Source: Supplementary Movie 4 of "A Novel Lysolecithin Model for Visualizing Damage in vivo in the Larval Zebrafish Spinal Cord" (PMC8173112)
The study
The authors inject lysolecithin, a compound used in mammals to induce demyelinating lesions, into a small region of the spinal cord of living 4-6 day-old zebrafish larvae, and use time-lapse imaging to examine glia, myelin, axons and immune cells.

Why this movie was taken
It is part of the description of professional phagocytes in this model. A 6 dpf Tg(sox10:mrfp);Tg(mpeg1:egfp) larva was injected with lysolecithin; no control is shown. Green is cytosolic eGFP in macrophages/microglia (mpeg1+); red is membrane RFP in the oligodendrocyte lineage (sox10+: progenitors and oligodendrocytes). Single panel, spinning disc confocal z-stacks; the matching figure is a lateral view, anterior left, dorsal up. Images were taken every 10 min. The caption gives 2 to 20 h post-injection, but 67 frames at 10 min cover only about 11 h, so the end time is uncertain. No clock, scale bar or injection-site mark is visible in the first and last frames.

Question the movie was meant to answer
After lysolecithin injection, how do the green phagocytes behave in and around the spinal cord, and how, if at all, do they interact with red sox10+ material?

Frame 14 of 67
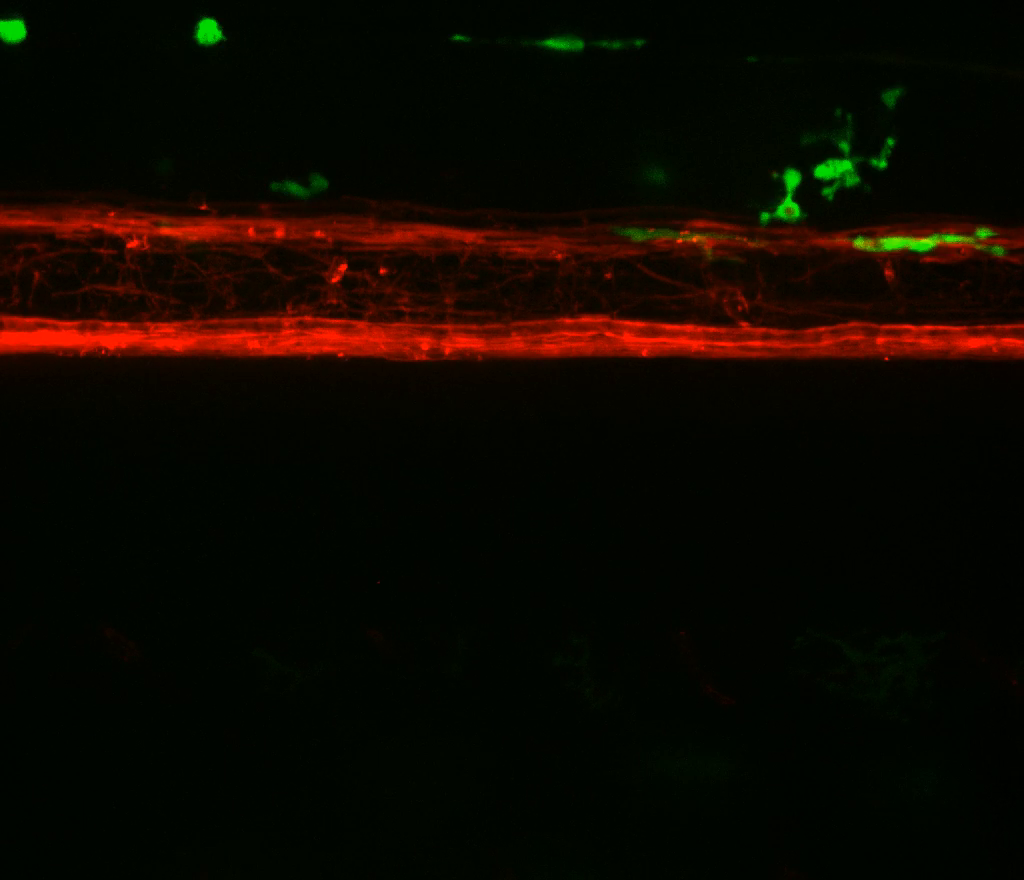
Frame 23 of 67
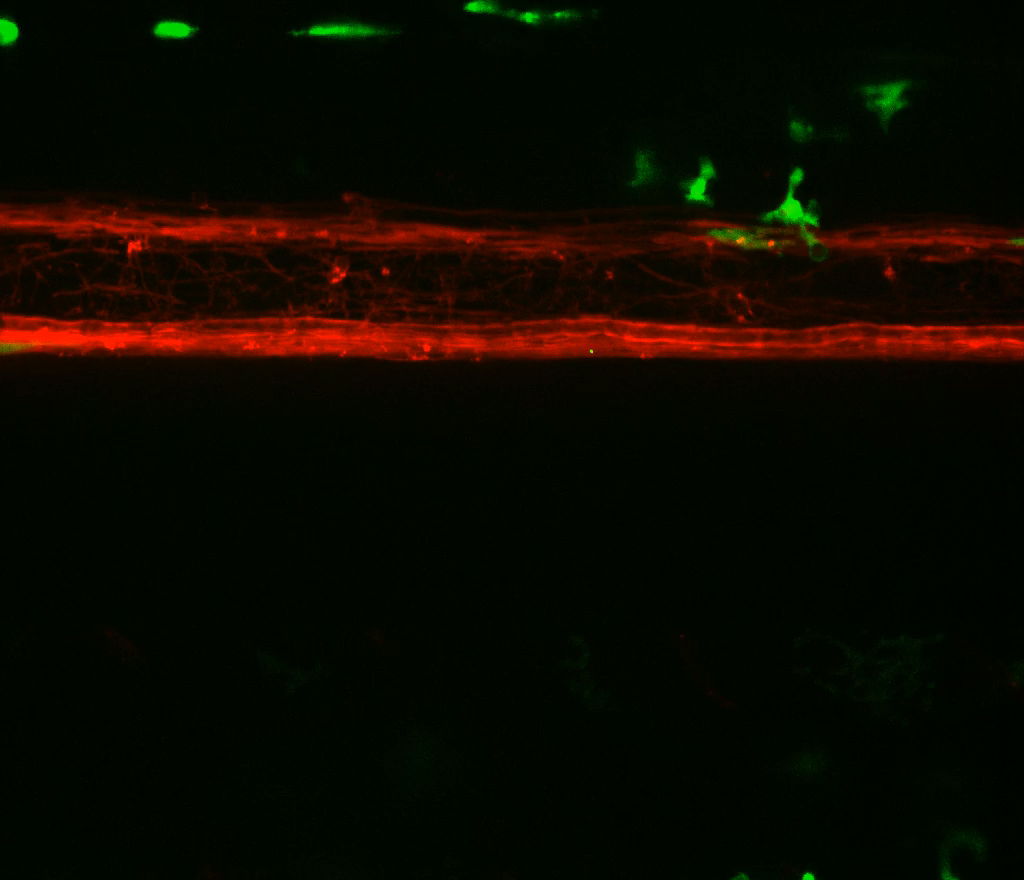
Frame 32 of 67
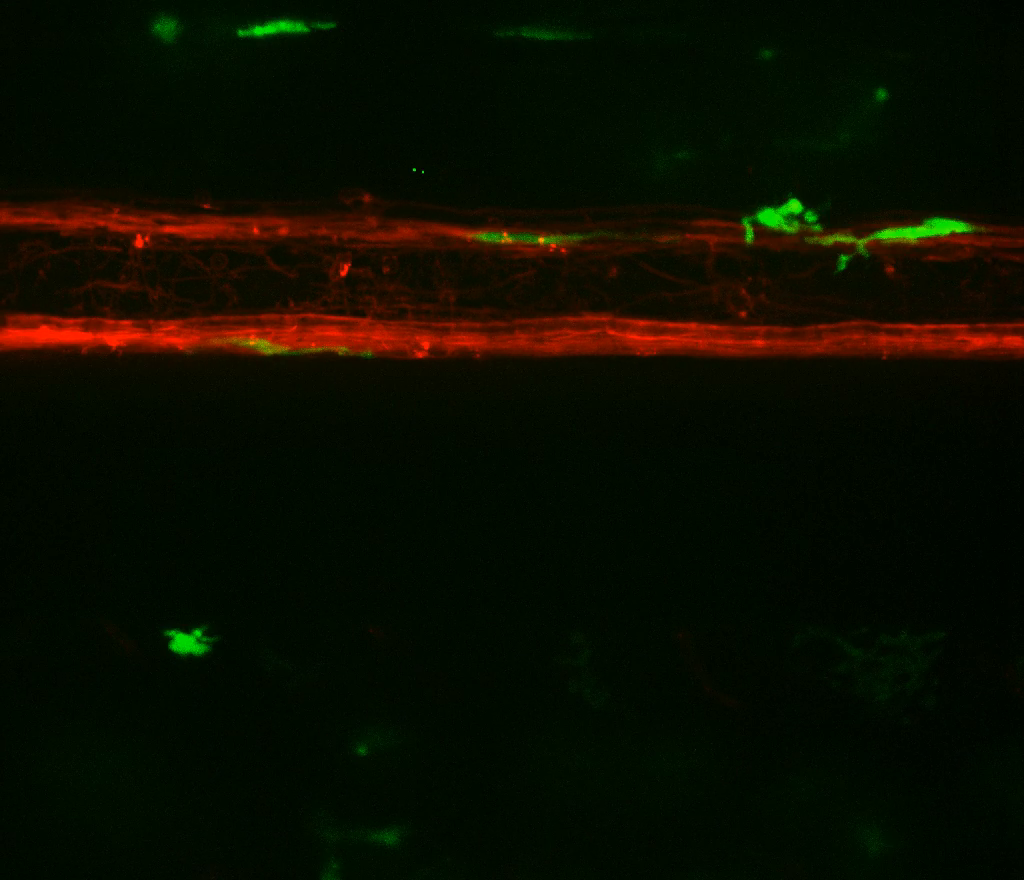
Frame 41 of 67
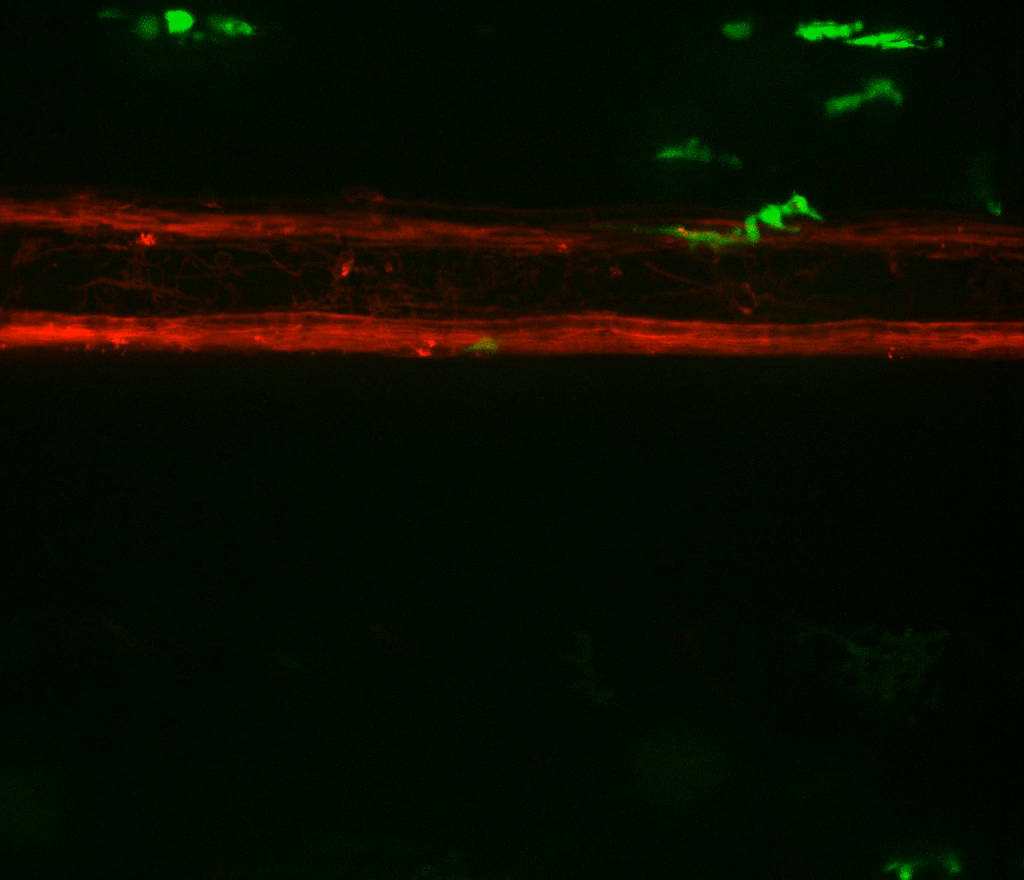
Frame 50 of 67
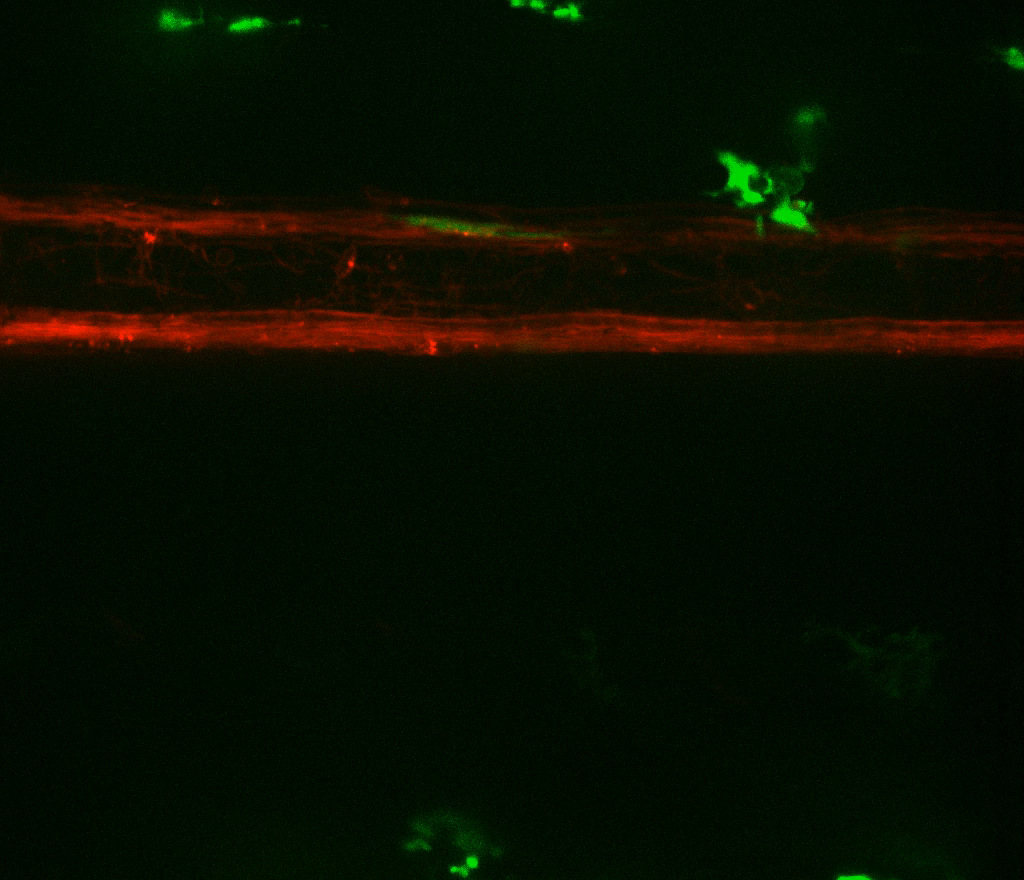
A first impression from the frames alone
The dim shuttling phagocyte turns back at the anchored phagocyte on two separate approaches. Seen: the dim mpeg1+ cell carrying sox10+ puncta reaches its most posterior positions around frames 23 and 44. Both times it abuts the anchored cell or its process, then runs anteriorly. It is never seen beyond that cell, and its last run (frames 57-63) takes it much farther anterior. Bright phagocytes do occupy the same tract beneath and posterior to the anchored cell, so the tract is passable. Inference: the two cells may repel on contact and divide the tract into territories, or the lesion edge may be a barrier that only some phagocytes cross. Two turns are few and could be chance.

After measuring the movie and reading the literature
Patrolling phagocyte turns near a parked neighbour
In one fish, a dim, debris-carrying phagocyte patrolling the dorsal spinal cord made four of its five tailward-end turns near a parked phagocyte, but it stayed in apparent contact for up to an hour before one of them, and one track cannot show whether the neighbour caused the turns.

Limits first: this is one cell in one fish, seen in projection. The tests the claim needs (many cells, true 3D contact, removal of the parked cell) cannot be run on these files, and the statistics I could run have little power.

A dim mpeg1+ phagocyte carrying red sox10+ puncta patrols the dorsal tract while a brighter one stays parked on the cord surface. The first reader saw two turns at the parked cell and suggested repulsion, territories or a barrier that only some cells cross.

The turns are real. The most posterior body positions are in frames 23 and 44, both beside the parked cell, with long anterior runs after. In all there are five posterior turns at a 60-px threshold: four of five lie within 54 px of each other near the parked cell, and one (frame 57) is over 300 px away with no neighbour. Before leaving in frame 45 the cell overlaps the parked cell's foot for 50-60 min, and a thin process appears to reach beneath it.

Is the neighbour the cause? Anterior runs are no commoner with the tip near (3 of 21 steps) than away (4 of 18). Free walks built from its own steps stay within its posterior limit in 58-59% of runs, 24% without drift. Against my reading, steps from x>=700 are more anterior (permutation p=0.046), though a walk null gives 0.24, and four turns so close together occur in only 3.3% of free walks. But a simulated hard barrier produces that clustering in only 5.3%, so it does not discriminate.

Fixed territories and a barrier to all phagocytes do not fit: bright cells lie anterior of the parked cell in frames 51 and 55 and posterior in 52 and 54. A barrier for this cell alone remains possible. Figure 6B, the one figure of this experiment, leaves the dim cell outside its panel, so depth is unknown. Videos 2 and 3 gave no scoreable repeat (0 of 2).

The source paper does not report this. The nearest opened paper, PMC6402705, already shows in larval zebrafish cord that microglia turn after touching microglia or macrophages, while macrophages do not respond. Cord patrolling by microglia is in PMC4553390. What is left is a possible instance in a different injury.

I favour ordinary patrolling with lingering beside the parked cells (about 0.55); slow redirection by the neighbour is possible (about 0.20) but unproven.

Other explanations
1. Slow contact-induced redirection of this cell by the parked one (about 0.20). For: 4 of 5 turns beside it; known for microglia meeting macrophages in larval cord (PMC6402705). Against: 50-60 min of apparent overlap before one departure, no excess of runs near the tip contact, 1 of 5 turns without a neighbour. Prompt repulsion is contradicted for that one event only.

2. Lesion edge or structural barrier (about 0.12). For: the parked group may mark the injection site, but no injection site is marked in Movie 4; Figure 1 shows dispersal in other larvae only. Against: bright cells occupy both sides, and the lowest tract red (x~600-650) is crossed freely by the dim cell. A barrier for this cell alone, for example at its depth, is not excluded.

3. Cells at different depths so contact is only apparent (about 0.13 as the whole account). Movie 4 is a projection. Figure 6B shows the anchored cell and a bright tract cell in one z-plane, by shape frame 8, but the dim cell (x 601-698) lies outside the panel (left edge about x 727), so its depth is unknown.

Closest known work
PMC6402705 (opened): larval zebrafish cord, pu1+ phagocytes after root avulsion. Microglia changed direction after contact with microglia (83%) or macrophages (89%); macrophages did not respond; after ablating a macrophage, microglia moved into its space. Same: mobile debris-carrying cell beside a stationary one. Differs: other injury, many cells, classes scored, ablation test. Left as new: only that a similar pairing may occur in a lysolecithin lesion (1 unclassified cell).

PMC4553390 (opened by keyword): ~30% of spinal microglia patrol up and down without injury, 98 um/h. Same: shuttling. Differs: no neighbour-dependent turning in the passages read.

PMC4398973 (found, not opened): contact inhibition of locomotion disperses Drosophila haemocytes.

PMC8608893 (found, not opened): model of regular retinal microglia spacing.

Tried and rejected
Capped tracker replaced because its x=745 cap builds in the limit. Automatic tips merge with the anchored cell in frames 1, 22-24 and 39-44; checked by eye, so the 3/21 vs 4/18 test depends partly on uncertain tips. A check used 15- and 35-px windows tighter than the data; redone with the observed 20, 52 and 54 px: 19%, 12% and 3.3% of free walks over 67 frames. A simulated barrier hardly raises these (25%, 15%, 5.3%), so this test cannot serve as evidence either way. Figure 6B as a depth test of the dim cell: outside the panel. Red intensity as a barrier map: minimum is not at the turning point. Kymographs of Videos 2 and 3: not trackable.

